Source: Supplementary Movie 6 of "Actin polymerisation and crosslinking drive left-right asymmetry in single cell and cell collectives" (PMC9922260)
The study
The authors confine human foreskin fibroblasts (HFF) to small adhesive patterns, deplete actin regulators or add actin drugs, and measure how actin fibres are arranged and how cells align in groups.

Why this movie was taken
It is part of a test of cells whose nuclei were removed (cytochalasin B plus centrifugation, then washing and recovery). Each panel shows one enucleated HFF cell on a circular fibronectin island (1,800 µm²). Green is LifeAct, which labels actin filaments. Left: untreated. Right: with 20 nM latrunculin A, a drug that sequesters actin monomers and depolymerises filaments, used here at low dose. Live imaging in this study was by spinning disc confocal, shown as maximum projections. Frames are 10 min apart, with a printed clock from 0 to 570 min; 0 min is probably the start of filming, not of plating or drug addition. Scale bar 10 µm.

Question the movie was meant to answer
Without a nucleus, how are actin fibres arranged and how do they move over time, is there any consistent handedness, and does low-dose latrunculin A make any difference?

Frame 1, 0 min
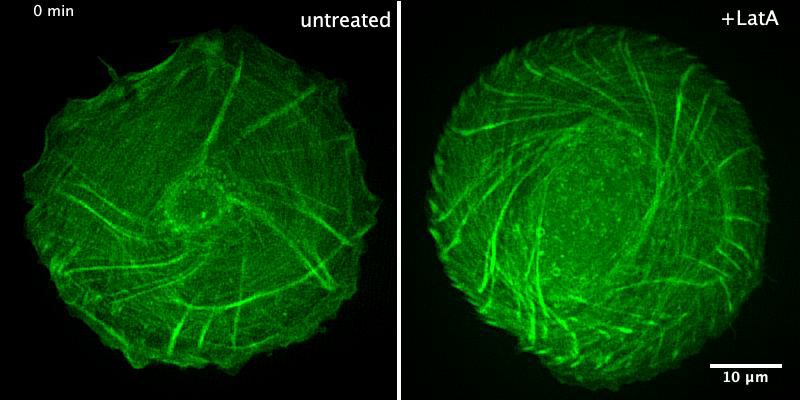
Each cell is a cytoplast, a fibroblast without its nucleus, spread on a round adhesive island that gives it no built-in left or right. In nucleated fibroblasts on such islands, radial fibres grow inward from focal adhesions at the edge, largely through formin-driven polymerisation. Myosin II-rich transverse arcs link them and flow toward the centre. The radial fibres can then tilt together and the whole network can swirl, usually anticlockwise. This experiment asks whether that handed behaviour needs a nucleus, and whether slightly lowering the supply of free actin monomers alters it.

Both cytoplasts have rebuilt thick actin bundles anchored near the edge, so keeping this architecture does not require a nucleus. The untreated cell has relatively sparse bundles around a small punctate actin ring, probably enclosing organelles left at the centre. Several bundles have inner ends offset anticlockwise from a true radius, though one is nearly radial. The latrunculin-treated cell is far from depolymerised: it carries many fibres, with short bundles crowding its margin, around a wide, bundle-poor centre dotted with actin puncta. Its fibres bend more coherently, with inner ends mostly offset clockwise. The two cells therefore begin with opposite tilts, but one frame cannot show rotation, and this is one cell per condition.

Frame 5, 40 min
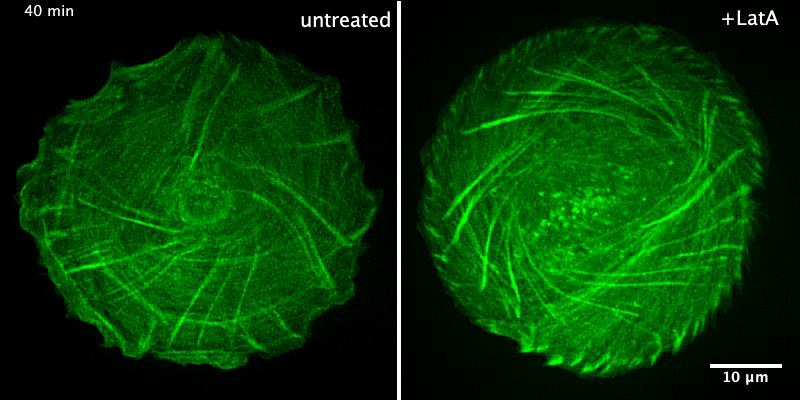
The latrunculin-treated cytoplast now shows signs of turning clockwise, not just a static tilt. Beside its centre, a bundle that stood nearly tangential on one side is replaced step by step by bundles sweeping further clockwise around the core. Long fibres from neighbouring margin sites lie increasingly tangential, their inner ends still offset clockwise. The crowded short fibres remain at the edge, so anchorage persists while the inner network reorients; at 10 min intervals, sliding and new assembly are hard to separate. Actin puncta brighten and cluster centrally from about 30 min, perhaps fibre remnants swept inward or actin around vesicles.

The untreated cytoplast turns only weakly, in the opposite sense. Its ring does not measurably rotate, but the actin meshwork 10–15 µm from the centre creeps anticlockwise by about 0.2 µm per 10 min, and the upper bundle's inner part leans several degrees further anticlockwise. Transverse arcs lie at changing distances from the lower margin, fading nearer the centre while others appear near the edge. This suggests that the centripetal flow driven by myosin II in intact cells continues without a nucleus.

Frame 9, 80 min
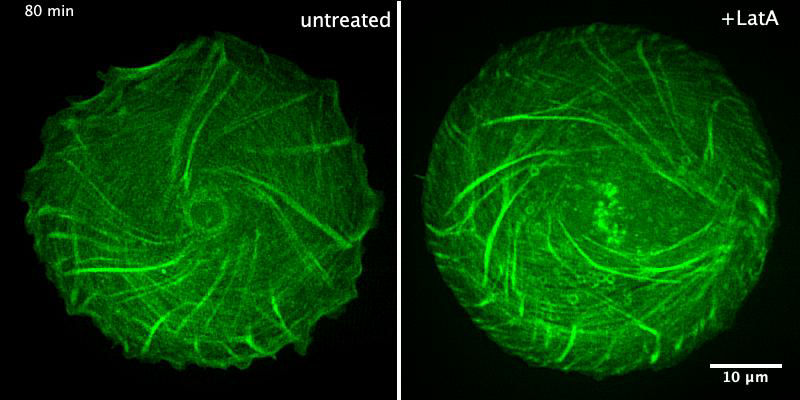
The latrunculin-treated cytoplast's inner network is rotating clockwise. The central actin puncta act as a tracer: their elongated cluster turns progressively clockwise by roughly a quarter turn in 40 min, although individual puncta cannot be followed. Long bundles now wrap tangentially around this core, and an inward bundle beside it shortens and disappears, so remodelling accompanies the rotation. This strengthens the case for real swirling, probably driven by myosin pulling on tilted, anchored fibres. The margin meanwhile becomes smoother with fewer prominent short bundles. Small actin rings, present since the start, gather beside the core by 80 min, probably actin around vesicles.

The untreated cytoplast settles into a more uniform anticlockwise tilt and turns slowly the same way. Its meshwork moves anticlockwise by about 0.3 µm per 10 min, and the inner parts of the lower and upper bundles lean further that way while their outer ends and the central ring nearly hold. Tilting and slow swirling thus go together. A transverse arc appears and fades by 60 min, showing continued turnover. Both cytoplasts thus organise handed patterns without a nucleus, in opposite directions.

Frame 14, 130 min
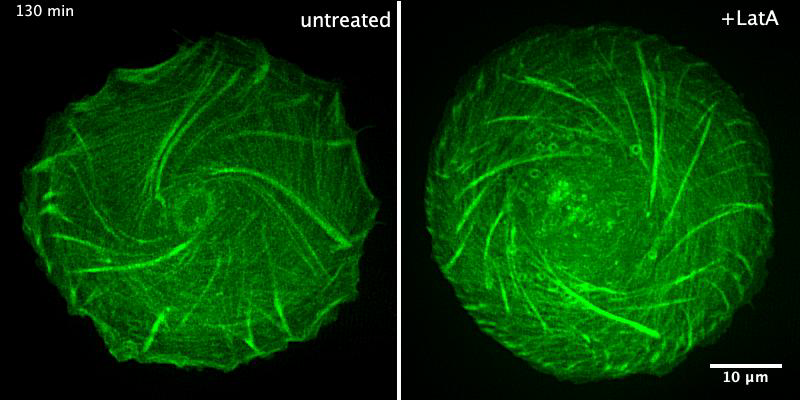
The latrunculin-treated cytoplast carries on swirling clockwise while its fibres spread into a more even pinwheel around a rounder core. The elongated cluster of actin puncta turns clockwise by about 45° up to 100 min, close to its earlier rate. It then scatters and regathers off-centre, so it cannot measure rotation over the last 20–30 min. Outer ends hold while inner parts reorganise: the lower bundle thickens and straightens from a nearly fixed margin site, and bundles from the upper margin now extend further along the core's flank. Growth from adhesions and sideways sweep probably both contribute. Short oblique bundles again crowd much of the margin, so their earlier thinning did not last.

The untreated cytoplast deepens its anticlockwise tilt by shear. About 9 µm from the centre its upper and right-hand bundles each swing roughly 20° anticlockwise, while their outer ends stay fixed, and the meshwork around them drifts the same way. The inner network therefore swirls slowly past anchored adhesions, far less than in the treated cell. Arcs still appear near the lower margin, and the ring shifts only slightly.

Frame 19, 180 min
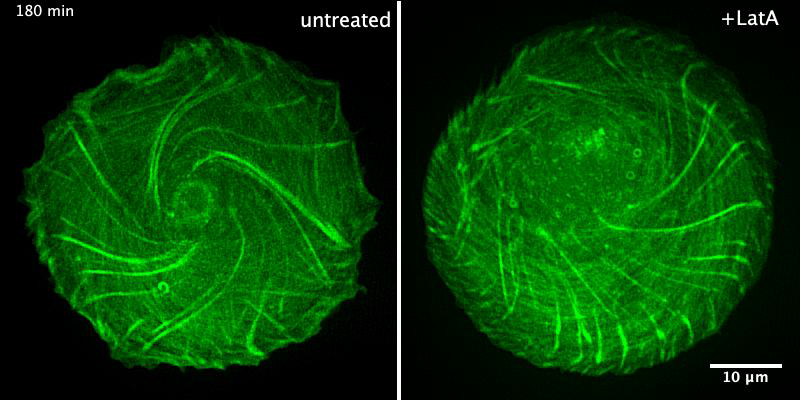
The latrunculin-treated cytoplast keeps turning clockwise, but its swirl becomes lopsided as the lower actin array is rebuilt. Its thick lower bundle persists to about 160 min, then thins, splays into finer fibres and is lost by 180 min, while new, nearly radial bundles grow in from the adjacent margin. Over the same period the core and its actin puncta shift several micrometres toward the opposite edge. Losing a tensioned bundle may have unbalanced the myosin pull, or the growing fibres may have displaced the core; the frames cannot decide. The puncta cluster again works as a tracer: it re-elongates by 140 min and its axis then turns clockwise by nearly a quarter turn.

The untreated cytoplast completes its anticlockwise pinwheel, and its core now visibly turns with it. A bright actin punctum just outside the ring moves anticlockwise from its left toward its lower left, about 40° between 160 and 180 min. Curved bundles lengthen from the lower margin toward the ring, filling a formerly sparse sector, probably by polymerisation at adhesions. The main outer anchors hold, so the inner network turns past them.

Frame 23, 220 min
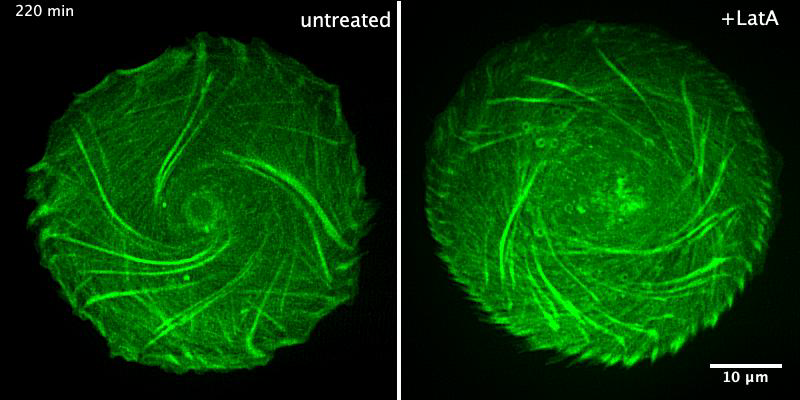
The latrunculin-treated cytoplast restores a centred clockwise pinwheel. The young lower bundles, nearly radial at 180 min, keep almost fixed outer anchors while their inner portions lengthen and sweep clockwise, ending steeply tilted around the core. Growth from adhesions combined with sideways pull by the myosin-contracted network would produce this. Neighbouring bundles bend the same way, and short marginal fibres form a regular oblique fringe, so the handed order now reaches the edge.

The core returns toward the middle as the lower bundles elongate, which weakens my idea that their growth pushed it away and favours rebalanced tension. The actin puncta disperse by 200 min and regather by 220 min, so they cannot measure rotation here.

The untreated cytoplast keeps swirling anticlockwise: the punctum beside its ring passes from the lower left to the underside, about 60° in 40 min. One arm moves against this flow. About 9 µm from the centre the upper bundle swings back clockwise by roughly 25° and straightens, probably because its tensioned inner attachment gave way. The inner ends of the right-hand and lower bundles recede from the ring, probably through disassembly, and the ring fades and reappears nearly in place.

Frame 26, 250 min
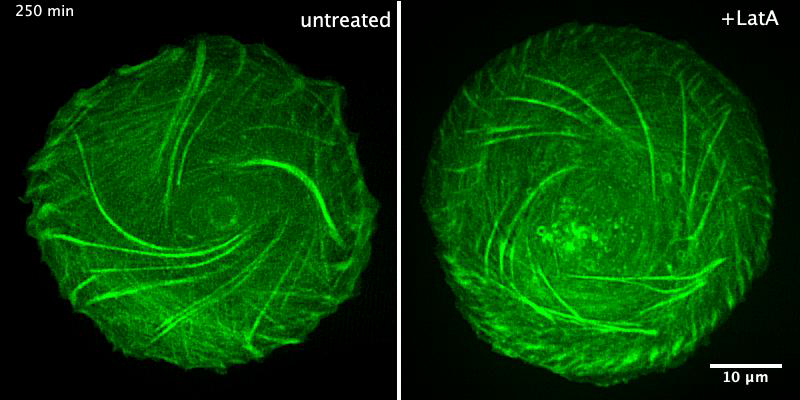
The latrunculin-treated cytoplast keeps swirling clockwise, and its core and rim both reorganise. The puncta cluster, now usable as a tracer, moves from one flank of the core to the other by way of its lower side. Its axis turns clockwise by about a quarter turn after 230 min, probably faster than before. Bundles on both flanks lengthen and curl around the core while their outer ends stay nearly fixed, consistent with growth at adhesions plus sideways pull. The lower bundles converge by 240 min into a thick, almost tangential cable, probably gathered by myosin-driven shear. From 240 min the lower edge also protrudes a few micrometres beyond the fringe of short bundles, probably as a thin actin-driven lamella.

The untreated cytoplast keeps swirling anticlockwise inside its pinwheel. An actin punctum shed near the upper bundle's tip travels anticlockwise down the left side of the core, nearly 2 µm per 10 min. The upper bundles become more radial, the right-hand bundle bends into a hook and loses a side strand, and the ring fades, then returns about 2 µm away, so its centre is not strictly fixed.

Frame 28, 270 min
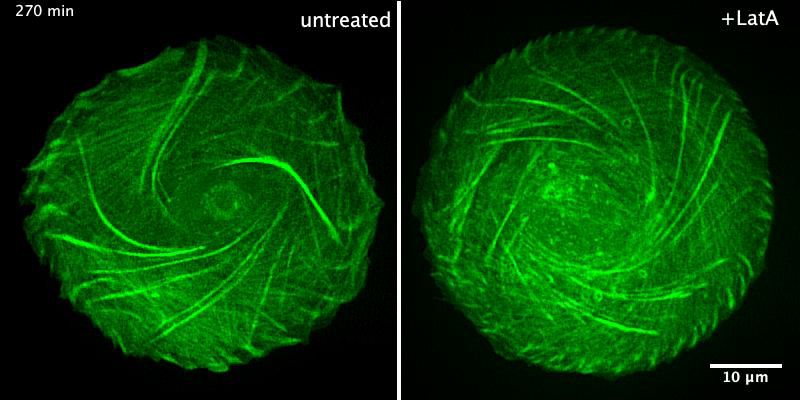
The latrunculin-treated cytoplast swirls on clockwise, but the shear now seems to break its own cables. The puncta cluster travels clockwise from the lower flank of the core to its upper flank, mostly by 260 min, then dims. The arched bundles beside it disappear, and the thick lower cable kinks and splits at 260 min, then thins while its outer end stays fixed. Probably the inner network drags on anchored bundles until they buckle, sever or disassemble. Meanwhile bundles from the opposite flank lengthen, and finer fibres wrap the underside of the core in continuous curves, so assembly renews the pinwheel. The lower protrusion has partly withdrawn, and short oblique bundles now reach the edge, so that lamella was transient.

The untreated cytoplast regains anticlockwise tilt as its network swirls: its upper bundles swing anticlockwise from a fixed outer anchor and curve toward the ring, and the meshwork all around drifts the same way by 0.3–0.4 µm per 10 min. The right-hand bundle's hook opens, while the left-hand bundle's inner tip recedes, so local remodelling rides on a whole-network turn.

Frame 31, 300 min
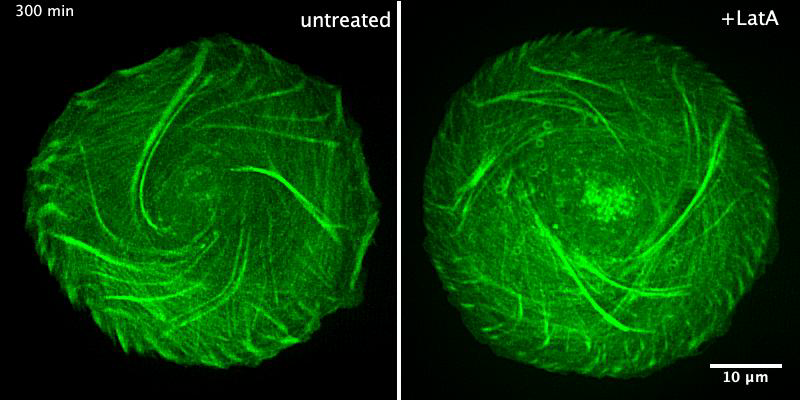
The latrunculin-treated cytoplast rebuilds the cable it had just lost. The fine curved fibres under its core gather by 290 min into two thick cables, one rising from the outer anchor that the earlier cable left behind. Its inner part then swings clockwise up the core's flank, so the earlier breakdown spared the adhesion, which probably reseeds a bundle that myosin consolidates. Bundles on the flanks likewise merge into fewer, thicker ones, and one upper bundle disappears. The actin puncta move over the top of the core toward its middle while their elongated cluster turns clockwise, becoming compact and bright by 300 min. This probably reflects inward flow concentrating them.

The untreated cytoplast tightens its anticlockwise pinwheel on one side only. Its upper bundle lengthens and curls around the centre, its tip and the puncta beside it passing anticlockwise from the core's left toward its underside, while the lower bundles' inner ends recede and the ring fades as its site drifts about 4 µm. New fibres extend inward from the upper right-hand margin. The slow anticlockwise swirl thus continues around a shifting centre.

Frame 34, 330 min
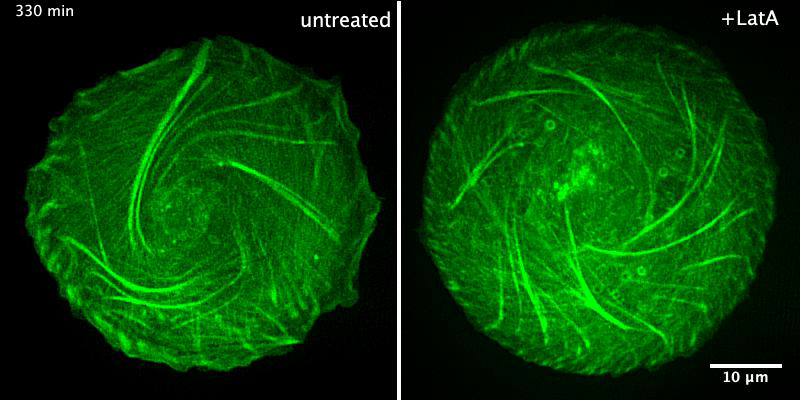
The latrunculin-treated cytoplast keeps its clockwise swirl, with the inner network turning quickly while bundles are swapped. The puncta cluster swings round the lower side of the core to its upper left flank, elongates, and turns its axis clockwise by about a quarter turn between 310 and 330 min. One of the two thick lower cables shrinks to a hooked remnant by 320 min and is then gone. The other keeps its outer attachment but swings clockwise and thins at its inner end, so consolidation was again temporary. Replacement comes from several margin sites: an upper bundle extends roughly 10 µm around the core's flank, and lower left bundles lengthen inward, probably by growth at adhesions plus sweep and merging.

The untreated cytoplast fills out its anticlockwise pinwheel. Upper right fibres lengthen and curve in beside the upper bundle, whose inner hook opens as its strands separate. The centre drifts about 4 µm toward the lower bundles, which bow around it. Outer anchors hold while the meshwork between them keeps drifting anticlockwise by about 0.3 µm per 10 min.

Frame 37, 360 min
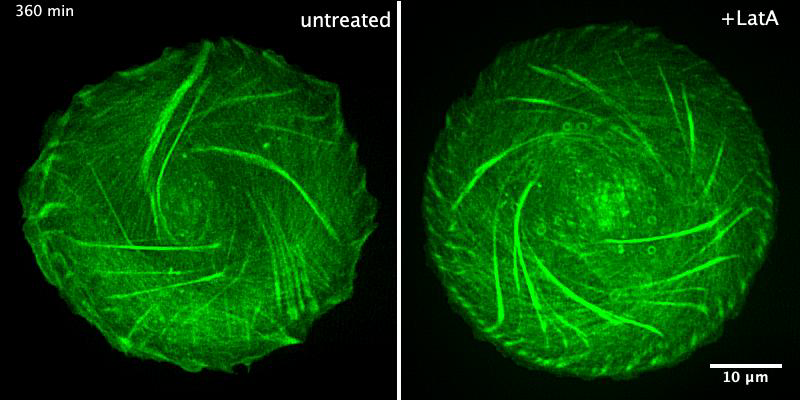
The latrunculin-treated cytoplast keeps swirling clockwise and gathers its lower bundles into one pinwheel arm. The lower cable frays at a thick node by 340 min. From a nearly fixed outer end, its inner part then sweeps clockwise and converges with neighbouring bundles, which together arch around the core's flank by 350–360 min, probably zippered by crosslinkers and myosin. The puncta cluster's axis turns clockwise by roughly a quarter turn by 350 min, then becomes too diffuse to read. Turnover continues: the upper bundle loses its inner half, the upper right bundle shrinks to a stub, and the right-hand cable's inner end recedes about 5 µm after 350 min, while the left-hand bundle extends over the core.

The untreated cytoplast redistributes its anticlockwise arms. The right-hand bundle lengthens and curls over the centre, and a fan of bundles assembles from the lower right margin. The lower left bundles straighten and swing toward the core, perhaps under rising tension. The main outer anchors and centre stay nearly fixed while the meshwork between them drifts anticlockwise by about 0.2 µm per 10 min, so this remodelling is superimposed on a slow swirl.

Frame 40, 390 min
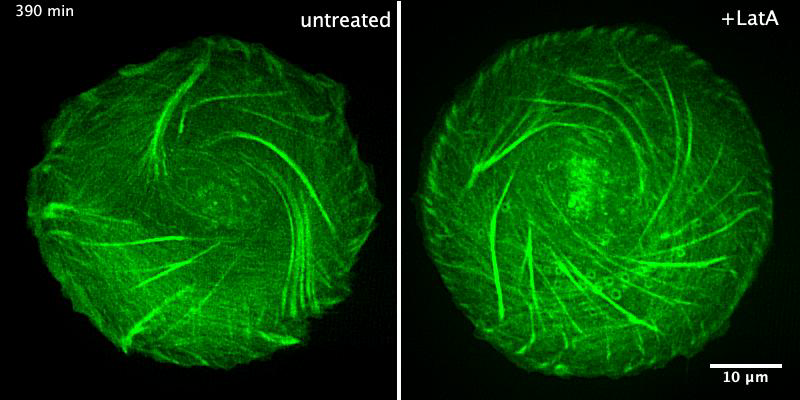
The latrunculin-treated cytoplast keeps swirling clockwise, but its shared lower arm comes apart. The arch still hugs the core's flank at 370 min. By 380–390 min its strands have detached from one another and straightened into separate, more radial bundles, while the right-hand cable shrinks to a small remnant. The main outer ends hold, so the failure is again in the inner network, probably severing or lost crosslinks rather than detachment. The core then moves about 4–5 µm away from these bundles, as it did when a lower bundle was lost near 180 min, which again favours unbalanced tension. Its regathered puncta cluster turns clockwise by roughly 45° after 370 min. Bundles from the upper right margin lengthen around the core, maintaining the pinwheel.

The untreated cytoplast strengthens one anticlockwise arm: the lower right fan lengthens several micrometres and curls around the centre, which drifts toward it. Meanwhile the inner upper bundle shrinks to a stub and left-hand bundles shorten. The peripheral meshwork still drifts anticlockwise by about 0.2 µm per 10 min, but the core shows no measurable turn here, so uneven growth and loss between fixed anchors dominate.

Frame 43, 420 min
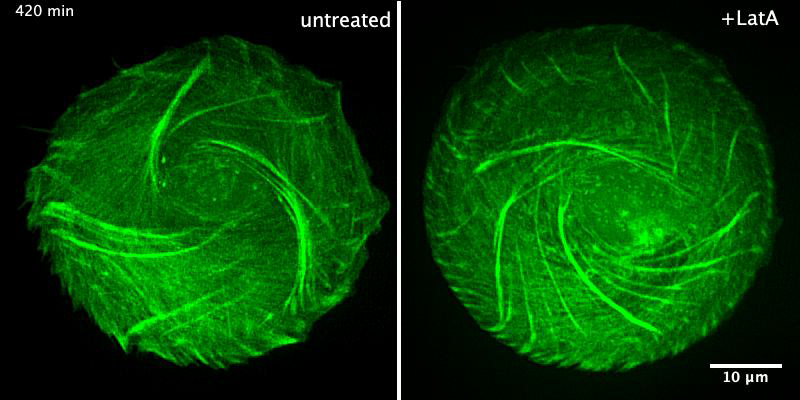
The latrunculin-treated cytoplast keeps swirling clockwise and rebuilds two long arms while losing others. The puncta cluster spreads by 400 min, then regathers and travels clockwise from the core's upper right flank to its lower right. The lower cable, straight at 390 min, keeps its outer anchor while its inner part extends roughly 10 µm and bends clockwise up the core's left flank, probably by growth at its adhesion plus myosin-driven sweep. The upper left bundle straightens at 400 min, then bends and extends across the top of the core. Bundles from the upper margin are disrupted by 400 min and leave mostly short remnants, and the core shifts several micrometres away from them. This again fits unbalanced tension.

The untreated cytoplast consolidates its anticlockwise pinwheel. The lower right strands converge into a thick curved arm, and left-hand bundles lengthen, merge and bow around the centre, probably through crosslinking and contraction. Outer anchors hold, but the inner network turns: actin puncta beside the upper bundle's tip move anticlockwise down the core's left side by nearly 2 µm per 10 min.

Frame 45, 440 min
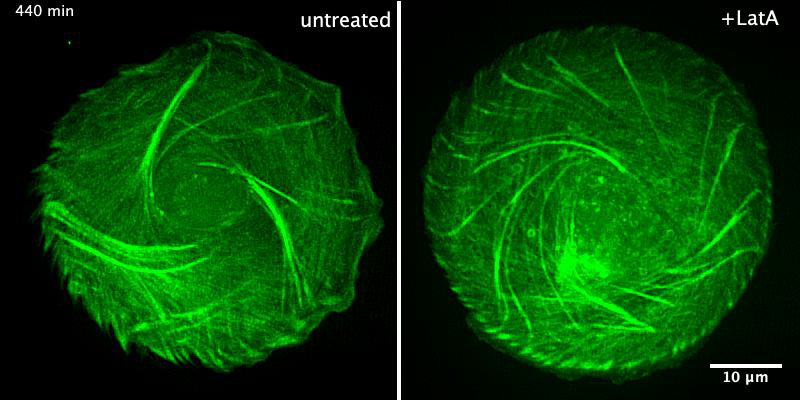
The latrunculin-treated cytoplast keeps swirling clockwise, and its inner network now collapses one of its own cables. The puncta cluster brightens as it travels clockwise from the core's lower right flank, under its lower side, to the lower left, covering roughly 5 µm per frame. The thick lower cable first broadens and splits at 430 min. By 440 min its arched inner half is gone where the cluster has arrived, and fine fibres fan from the dense cluster up the core's flank. The cable's outer half and anchor persist. Myosin probably drew the failing cable's filaments into this contractile, aster-like knot, although severing and passive accumulation are also possible. The upper left bundle loses its recent extension across the core, while the lower left bundle arches further around it and upper-margin bundles lengthen, renewing the pinwheel.

The untreated cytoplast keeps its anticlockwise tilt while its centre shifts about 2 µm. The upper bundle's inner end extends around it, with puncta descending anticlockwise beside the tip, while the right-hand arm straightens, frays and thins. Outer anchors largely hold and the meshwork between them drifts anticlockwise by about 0.3 µm per 10 min, so the slow swirl continues.

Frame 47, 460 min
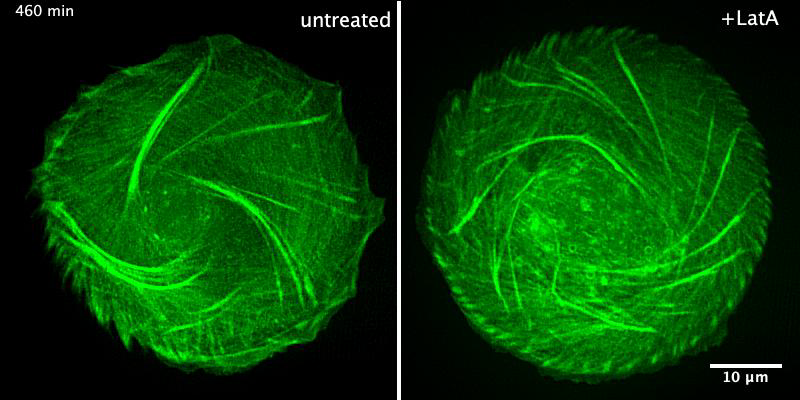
The latrunculin-treated cytoplast keeps swirling clockwise and disperses the actin knot that formed as its cable failed. The knot moves about 5 µm from the core's lower left flank to its left by 450 min, stretching into a band as a gap opens in the surrounding meshwork. By 460 min the gap has largely filled and the knot is a diffuse patch, with puncta spread across the core. So the knot was transient; tension probably tore the mesh locally, and turnover then dissolved the knot and repaired the tear. The old cable's anchored remnant now kinks sharply into a thin strand reaching the core, as if still dragged. The lower left arch loses its extension over the core, while right-hand and upper-margin bundles lengthen around it, renewing the pinwheel.

The untreated cytoplast keeps its anticlockwise pinwheel as its centre drifts about 4 µm toward the lower left bundles, which bow and converge. The right-hand arm extends inward behind it and the upper bundle straightens. Outer anchors hold while the peripheral meshwork moves anticlockwise by about 0.4 µm per 10 min and puncta pass down the core's left side, so the network is swirling.

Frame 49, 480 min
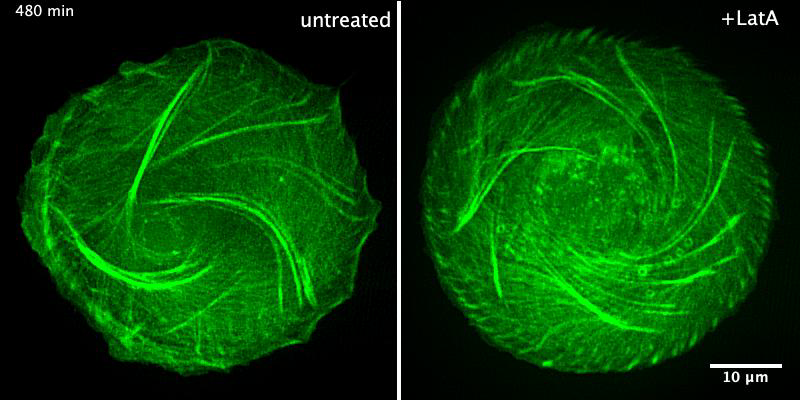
The untreated cytoplast re-extends its edge while keeping its anticlockwise pinwheel. Its left and lower left margin, toothed and drawn in between short bundles at 460 min, advances about 1 µm by 470 min and another 1 µm by 480 min, first on the upper left, ending smooth-fronted with an actin band parallel to the edge behind it. Branched actin assembly probably drives the protrusion, and myosin II may be condensing its rear into a new arc. The right-hand arm lengthens at least 6 µm inward and left-hand strands merge into a thicker arm. The central ring sharpens as it drifts about 4 µm toward the lower left bundles, and bright puncta on it pass anticlockwise from its lower left to its lower right. Main anchors hold, so the core turns within them.

The latrunculin-treated cytoplast swirls on clockwise: its regathered puncta pass from the core's left flank to the upper left, then the top. The left arch loses its descending tip where the puncta arrive but still reaches over the core. The kinked strand has already vanished by 470 min, while lower bundles lengthen toward the core as a clockwise-tilted fan, again renewing the pinwheel from anchored sites.

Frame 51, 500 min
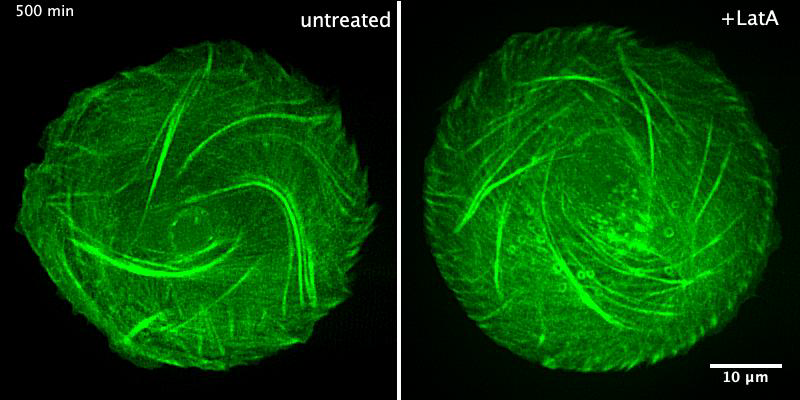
The latrunculin-treated cytoplast keeps swirling clockwise. Its puncta sweep from the top of the core around its right side to the lower right in 20 min, then bunch brightly, so the inner network has turned by at least a quarter turn. Cables lose their inner ends along this path. The left arch, which still reached over the core at 480 min, is cut back by 490 min and then splays. The right-hand bundles lose their curved inner portions by 500 min, leaving short, straight, anchored segments. Moving network probably severs or pulls in these ends. Behind it, a lower bundle extends roughly 10 µm up the core's left flank, renewing the pinwheel.

The untreated cytoplast keeps its anticlockwise pinwheel while its ring drifts about 4 µm rightward. The upper bundle loses its frayed inner node and thins, and the upper right bundle curves more. The left lamella's arc-like band becomes diffuse, while short bundles appear at the right and lower margins, suggesting renewed adhesion-linked assembly. Main anchors hold while the inner meshwork moves anticlockwise by about 0.4 µm per 10 min.

